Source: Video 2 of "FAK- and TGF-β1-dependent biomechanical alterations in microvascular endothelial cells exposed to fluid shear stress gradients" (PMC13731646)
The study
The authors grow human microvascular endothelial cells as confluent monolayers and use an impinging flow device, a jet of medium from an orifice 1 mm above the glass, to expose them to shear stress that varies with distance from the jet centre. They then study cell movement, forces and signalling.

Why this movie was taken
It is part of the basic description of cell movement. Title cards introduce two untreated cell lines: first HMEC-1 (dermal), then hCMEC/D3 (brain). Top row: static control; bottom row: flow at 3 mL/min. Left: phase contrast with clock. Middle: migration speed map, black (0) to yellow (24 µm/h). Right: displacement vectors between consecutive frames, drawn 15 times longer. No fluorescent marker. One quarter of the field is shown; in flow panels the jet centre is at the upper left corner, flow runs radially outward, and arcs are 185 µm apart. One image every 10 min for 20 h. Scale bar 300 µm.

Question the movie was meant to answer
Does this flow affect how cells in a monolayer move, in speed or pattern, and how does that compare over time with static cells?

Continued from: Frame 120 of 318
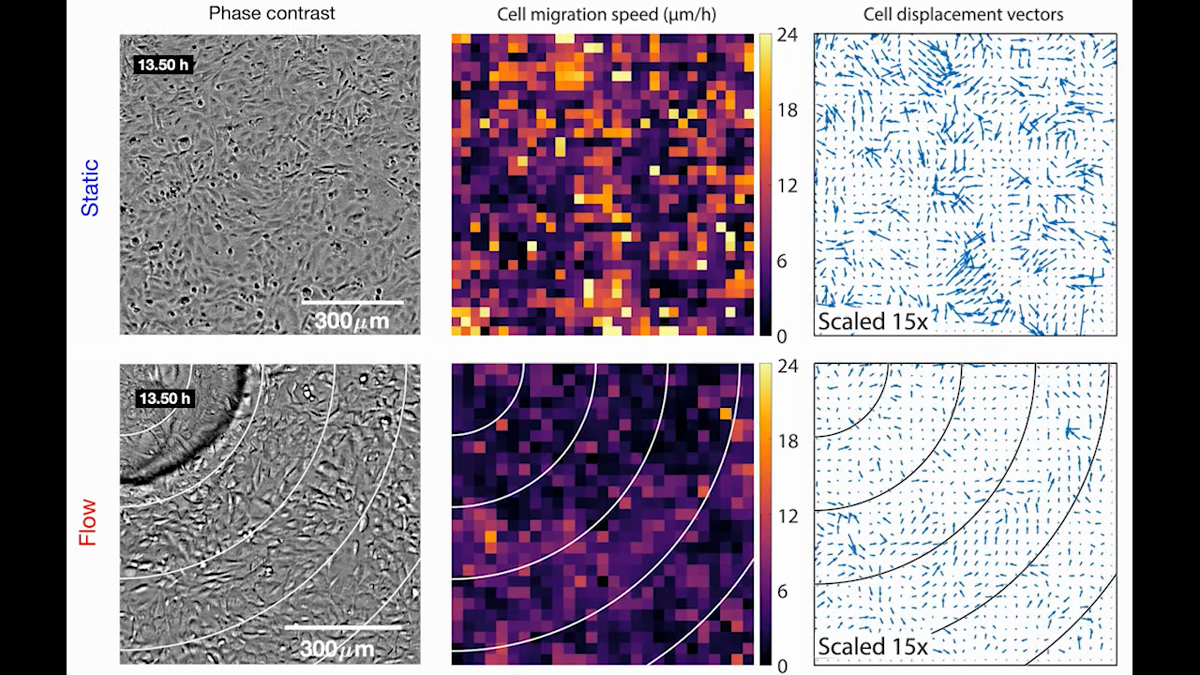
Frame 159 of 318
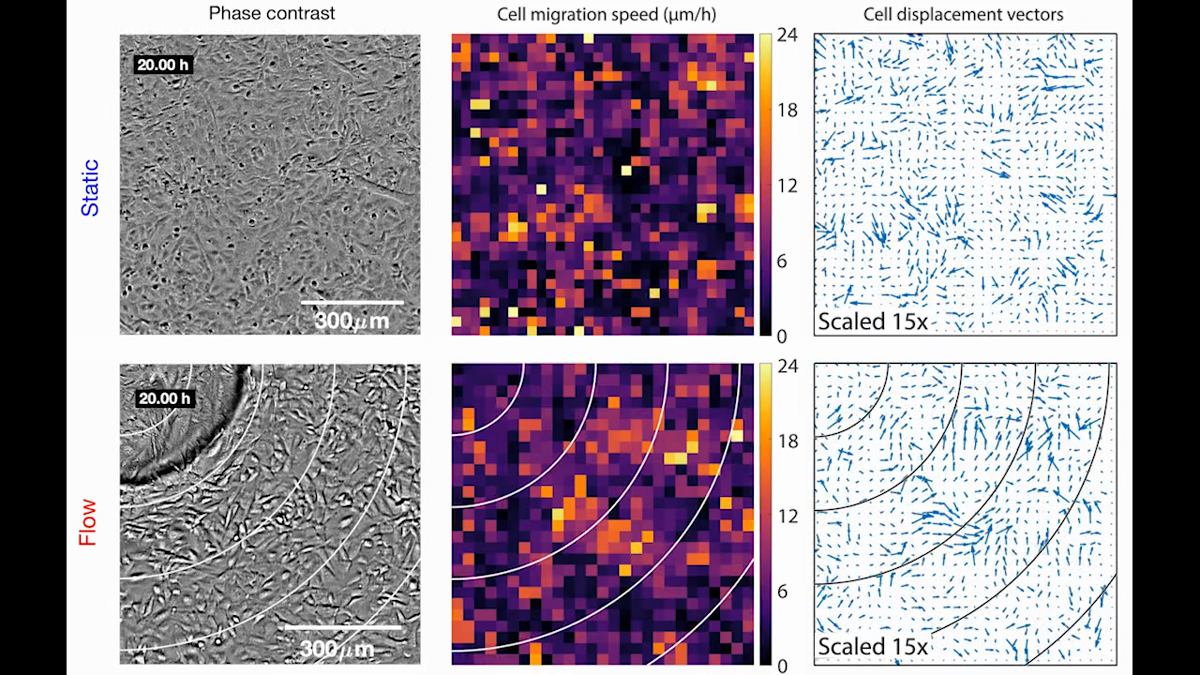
The flow-exposed HMEC-1 cells regain speed, and by 20 h they match the static ones. Their average climbs from about 4 µm/h at 15 h to 6 µm/h at 17.7 h, dips to about 5, and returns to 6 by 19.5 to 20 h, with clusters at roughly 12 to 20 µm/h. The static cells settle near 6 µm/h from 16 h onward, so the gap closes mainly because the flow-exposed cells speed up. They now move at least as fast as when recording began, so flow's restraint, if that is what it was, is not permanent, and crowding alone cannot easily explain a quiet state that reverses.

The cells may be adapting to sustained shear by remodelling adhesions and junctions, which could let neighbours move together again. However, under flow cell outlines are more phase-bright than in the quiet hours, back to their contrast at the start, so a slow focus change could raise the measured speed; partial retraction or weakening junctions are alternatives. In the last hours many displacements also lean the same way across the field rather than along radii, which could be collective drift or residual image shift.

At 20 h the fastest clusters lie mainly between the second and fourth arcs, but only in parts of that band. In the preceding hour the cells nearest the jet centre were just as fast, so this is a passing arrangement, not a response to shear level.

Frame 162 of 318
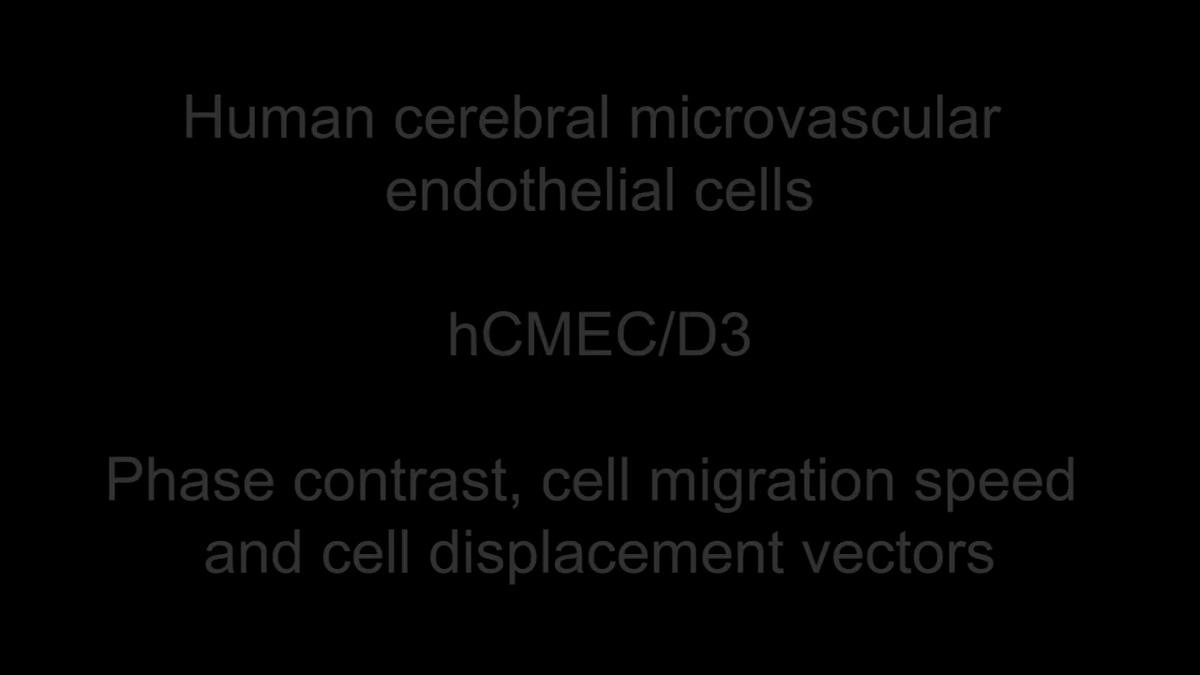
The system now changes from skin to brain endothelium: the title card introduces hCMEC/D3, an immortalised human cerebral microvascular line, and no cells are shown yet. The HMEC-1 record ends at 20 h, so whether the late revival under flow would have lasted, or settled into a ring around the jet, stays open.

Brain capillary endothelium in vivo forms the blood–brain barrier, with claudin-5-rich tight junctions added to VE-cadherin adhesion. hCMEC/D3 keeps part of this character, though in culture its barrier is known to be leakier than in vivo. Tighter coupling could make these cells move less or in larger groups, but that is a guess until the static sheet appears.

The second line is a useful test. If flow again slows cells early, without radial guidance, and the restraint later lifts, a shared endothelial response becomes more likely; a different course would point to vessel-bed identity, or to culture-specific differences such as density.

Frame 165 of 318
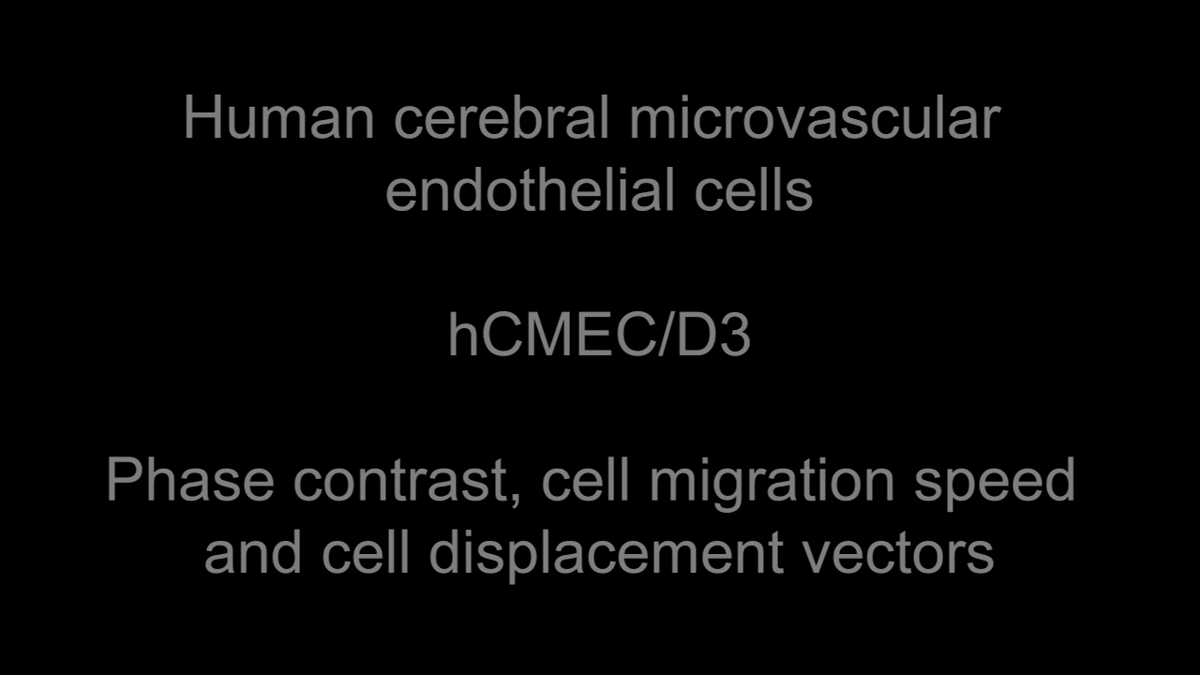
No brain endothelial cells are visible yet: the hCMEC/D3 title is only fading in, so this interval says nothing about how that sheet moves or responds to flow, and the comparison with HMEC-1 stays open.

When the cells appear, the static sheet should be judged first, because a line that is already slow at rest leaves flow little room to slow it further. The dermal line also showed that one early interval is not enough: its static cells slowed over many hours, and its flow-exposed cells went quiet and then regained their starting speed. The brain line therefore needs to be compared at matched times, with attention to starting density and cell shape, before any difference is put down to its vascular origin.

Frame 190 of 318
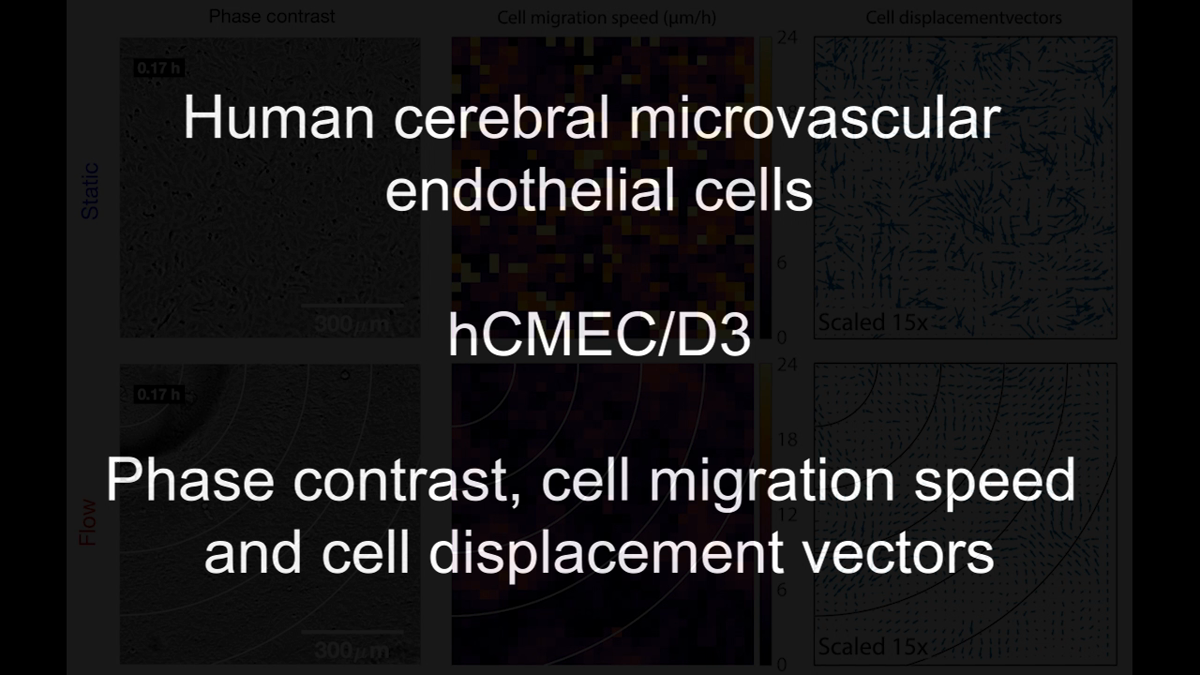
The brain endothelial sheets come into view in their first 10 minutes (0.17 h), and the static hCMEC/D3 cells already register as clearly more motile than those under flow. Static patches reach mid to high speeds beside nearly still ones, with displacements in many directions, while most flow-exposed cells sit low on the scale with short displacements. The title dims both rows alike, so this contrast is usable, though fine detail is not.

The brain line is therefore not slow at rest, which leaves flow room to slow it and gives no early support to my guess that tighter junctions would restrain it. The dermal line began with the same contrast, so rapid shear-induced restraint in both is plausible. Both static sheets, however, also share low-contrast phase images and isolated fast map squares, so a common tracking error could contribute. Some patches under flow look slightly faster, but no ring or radial migration is evident.

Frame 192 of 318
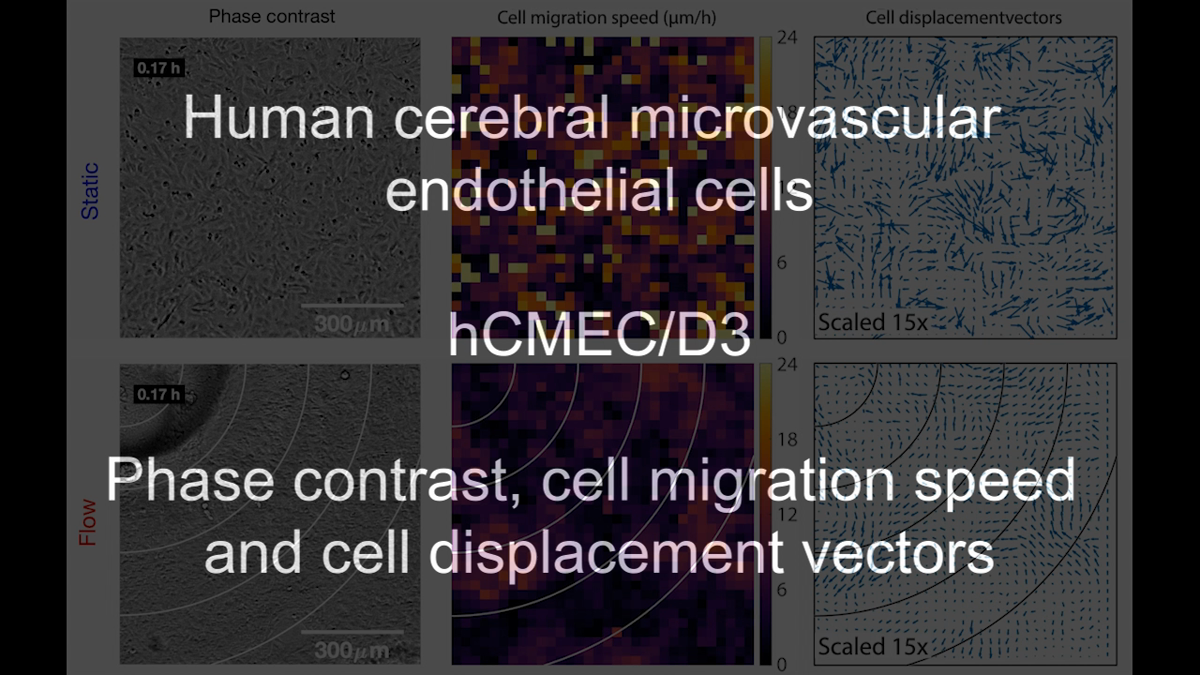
The brain endothelial sheets have not advanced: the clock still reads 0.17 h, and only the title fade is lifting, so the faster movement of the static hCMEC/D3 cells is the same single 10-minute reading seen more clearly.

What can now be read better is how neighbours move relative to each other. Under flow, the slightly faster cells form broad, smooth patches, with short displacements that turn gradually from one neighbour to the next. Junction-coupled cells shifting together would produce this, although slight local image distortion could too. The static cells show some swirling groups with shared direction, but also abrupt jumps between speed-ceiling and nearly still map squares, so real motility and tracking error are probably mixed there. The moderate patches under flow lie both between the outer arcs and elsewhere, without completing a ring or pointing consistently outward, so nothing yet ties the cells' movement to local shear.

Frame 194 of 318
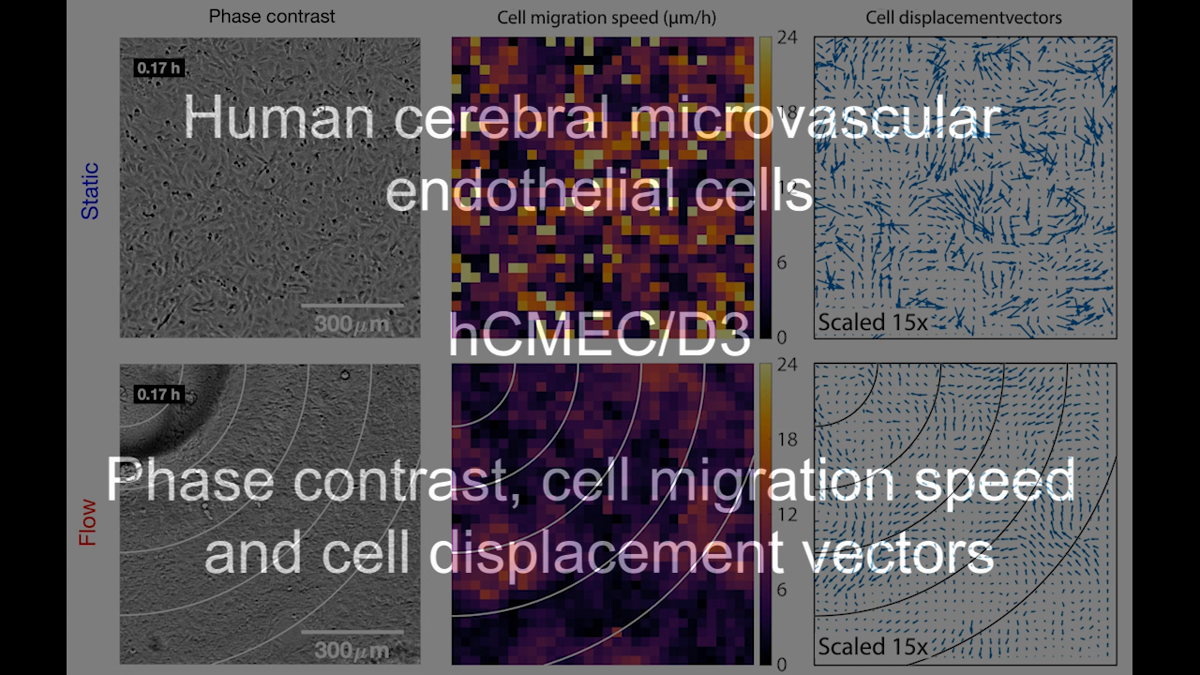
The brain endothelial sheets have not advanced: the clock still reads 0.17 h, and the cells, speed patches and displacements are the same as the title fades. The static hCMEC/D3 cells still register as faster, with no new evidence for how either sheet behaves over time.

The clearer view does sharpen one point about local shear. Two of the faster patches under flow, at roughly 8 to 12 µm/h, lie at a similar distance from the jet centre, between the third and fourth arcs, yet cells between them at that same radius are slow. Cells at equal radius should feel similar shear if the jet is symmetric, so shear magnitude alone does not explain these patches. Local differences in density, adhesion or junctional pulling probably contribute. If a shear-dependent response is developing, the faster zones should join into a lasting ring over later intervals.

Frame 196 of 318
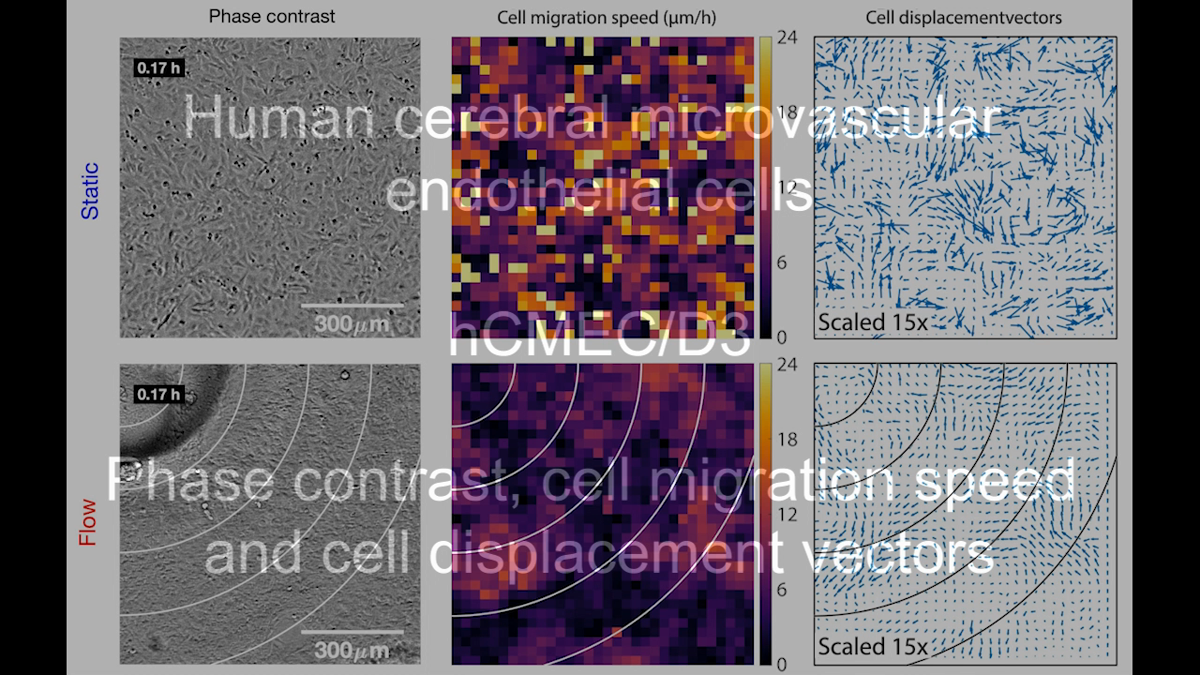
Neither brain endothelial sheet has advanced: the clock still reads 0.17 h, and the cells, speed patches and displacements are unchanged as the title fades. The static hCMEC/D3 cells' faster movement therefore still rests on a single 10-minute interval.

The clearer static phase image does suggest another source for the isolated speed-ceiling squares. Small, dark, compact spots are scattered among the spindle-shaped cells, and few comparable ones stand out under flow. They could be rounded cells, dividing or loosely attached, or simply debris. Loose bodies that shift independently of the junction-coupled sheet would register as abrupt jumps, and flow would probably wash them away, widening the apparent gap between the cultures without any change in the attached cells' motility. That is a guess, and it would not explain the static groups whose neighbouring displacements share a direction; those remain the better evidence for real collective movement.

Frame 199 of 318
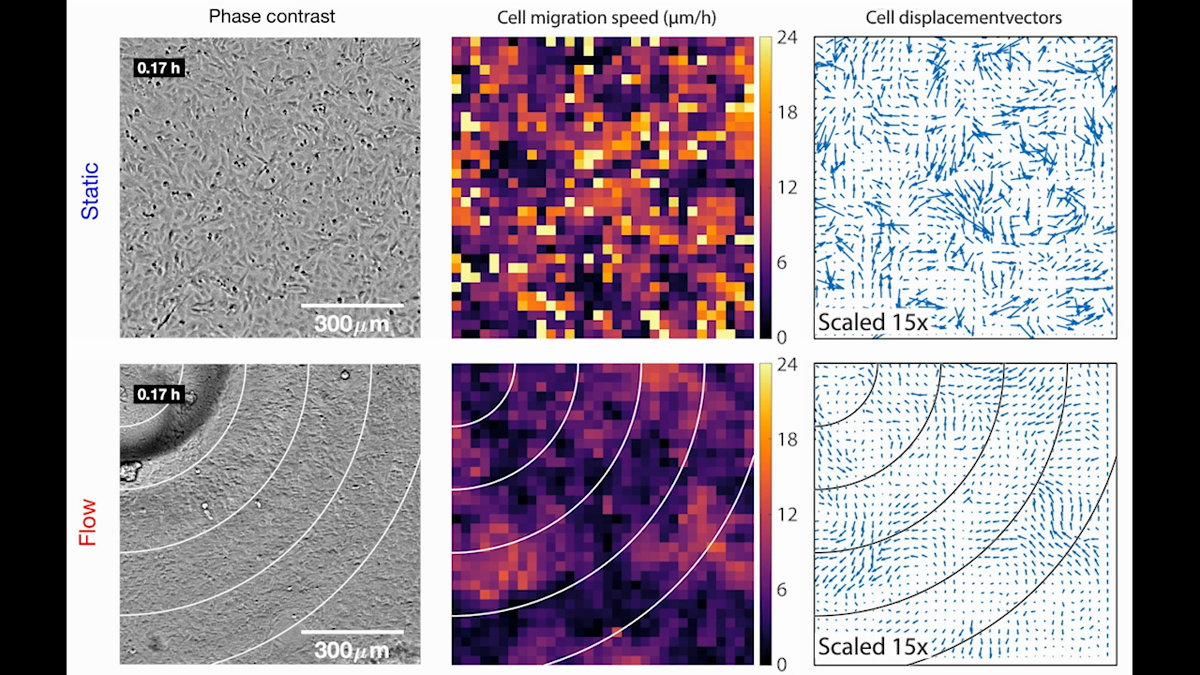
Neither brain endothelial sheet has advanced: the clock still reads 0.17 h, and the cells, speed patches and displacements are unchanged now that the title has cleared. This is the unobstructed baseline for hCMEC/D3. Static cells form a mosaic from nearly still to the 24 µm/h ceiling, while most cells under flow register below about 8 µm/h, with a few broad patches near 10 to 13 µm/h.

Those patches lie outside the third arc, while cells nearest the jet centre stay slow, but they occupy only parts of each radius and one lies beyond the fourth arc, so no ring has formed. The static cells are plainly spindle-shaped, whereas outlines under flow are hard to make out. The flow device may distort the phase contrast, so this cannot yet be read as a shear-induced shape change, and differences in tracking may still contribute to the speed gap.

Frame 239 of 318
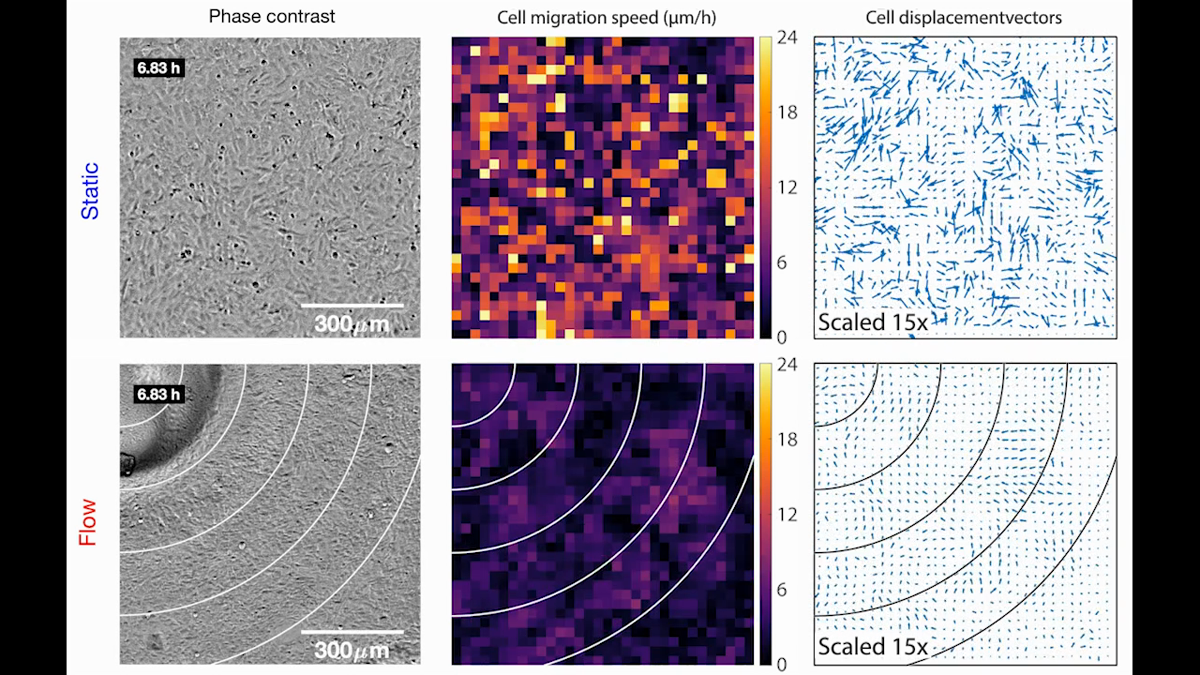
The two brain endothelial sheets diverge further before the gap begins to narrow. Static hCMEC/D3 cells speed up from about 9 to 12 µm/h, with clusters at the 24 µm/h ceiling abundant from about 1 to 3.5 h, then slow to just under 8 µm/h by 6.8 h, when mostly small, scattered fast spots remain. A constant tracking error cannot produce that rise and fall. Recovery from handling followed by crowding or junction maturation could, though this is a guess.

Cells under flow fall quiet within half an hour, from about 5 to 2.6 µm/h, and stay mostly below about 6 µm/h, whereas the dermal line kept showing faster patches until just after 5 h. Broad patches return briefly at about 4.2 and 4.7 h, and most widely at 6.0 to 6.3 h, when neighbours move together beyond the third arc and then around the jet centre at up to 12 µm/h; most of this has faded by 6.7 h. Patches that appear at different radii within successive intervals suggest passing junctional pulls, or slight image shifts, rather than a response set by local shear.

Early restraint without radial guidance now appears in both lines, but the brain line's static cells decline earlier.

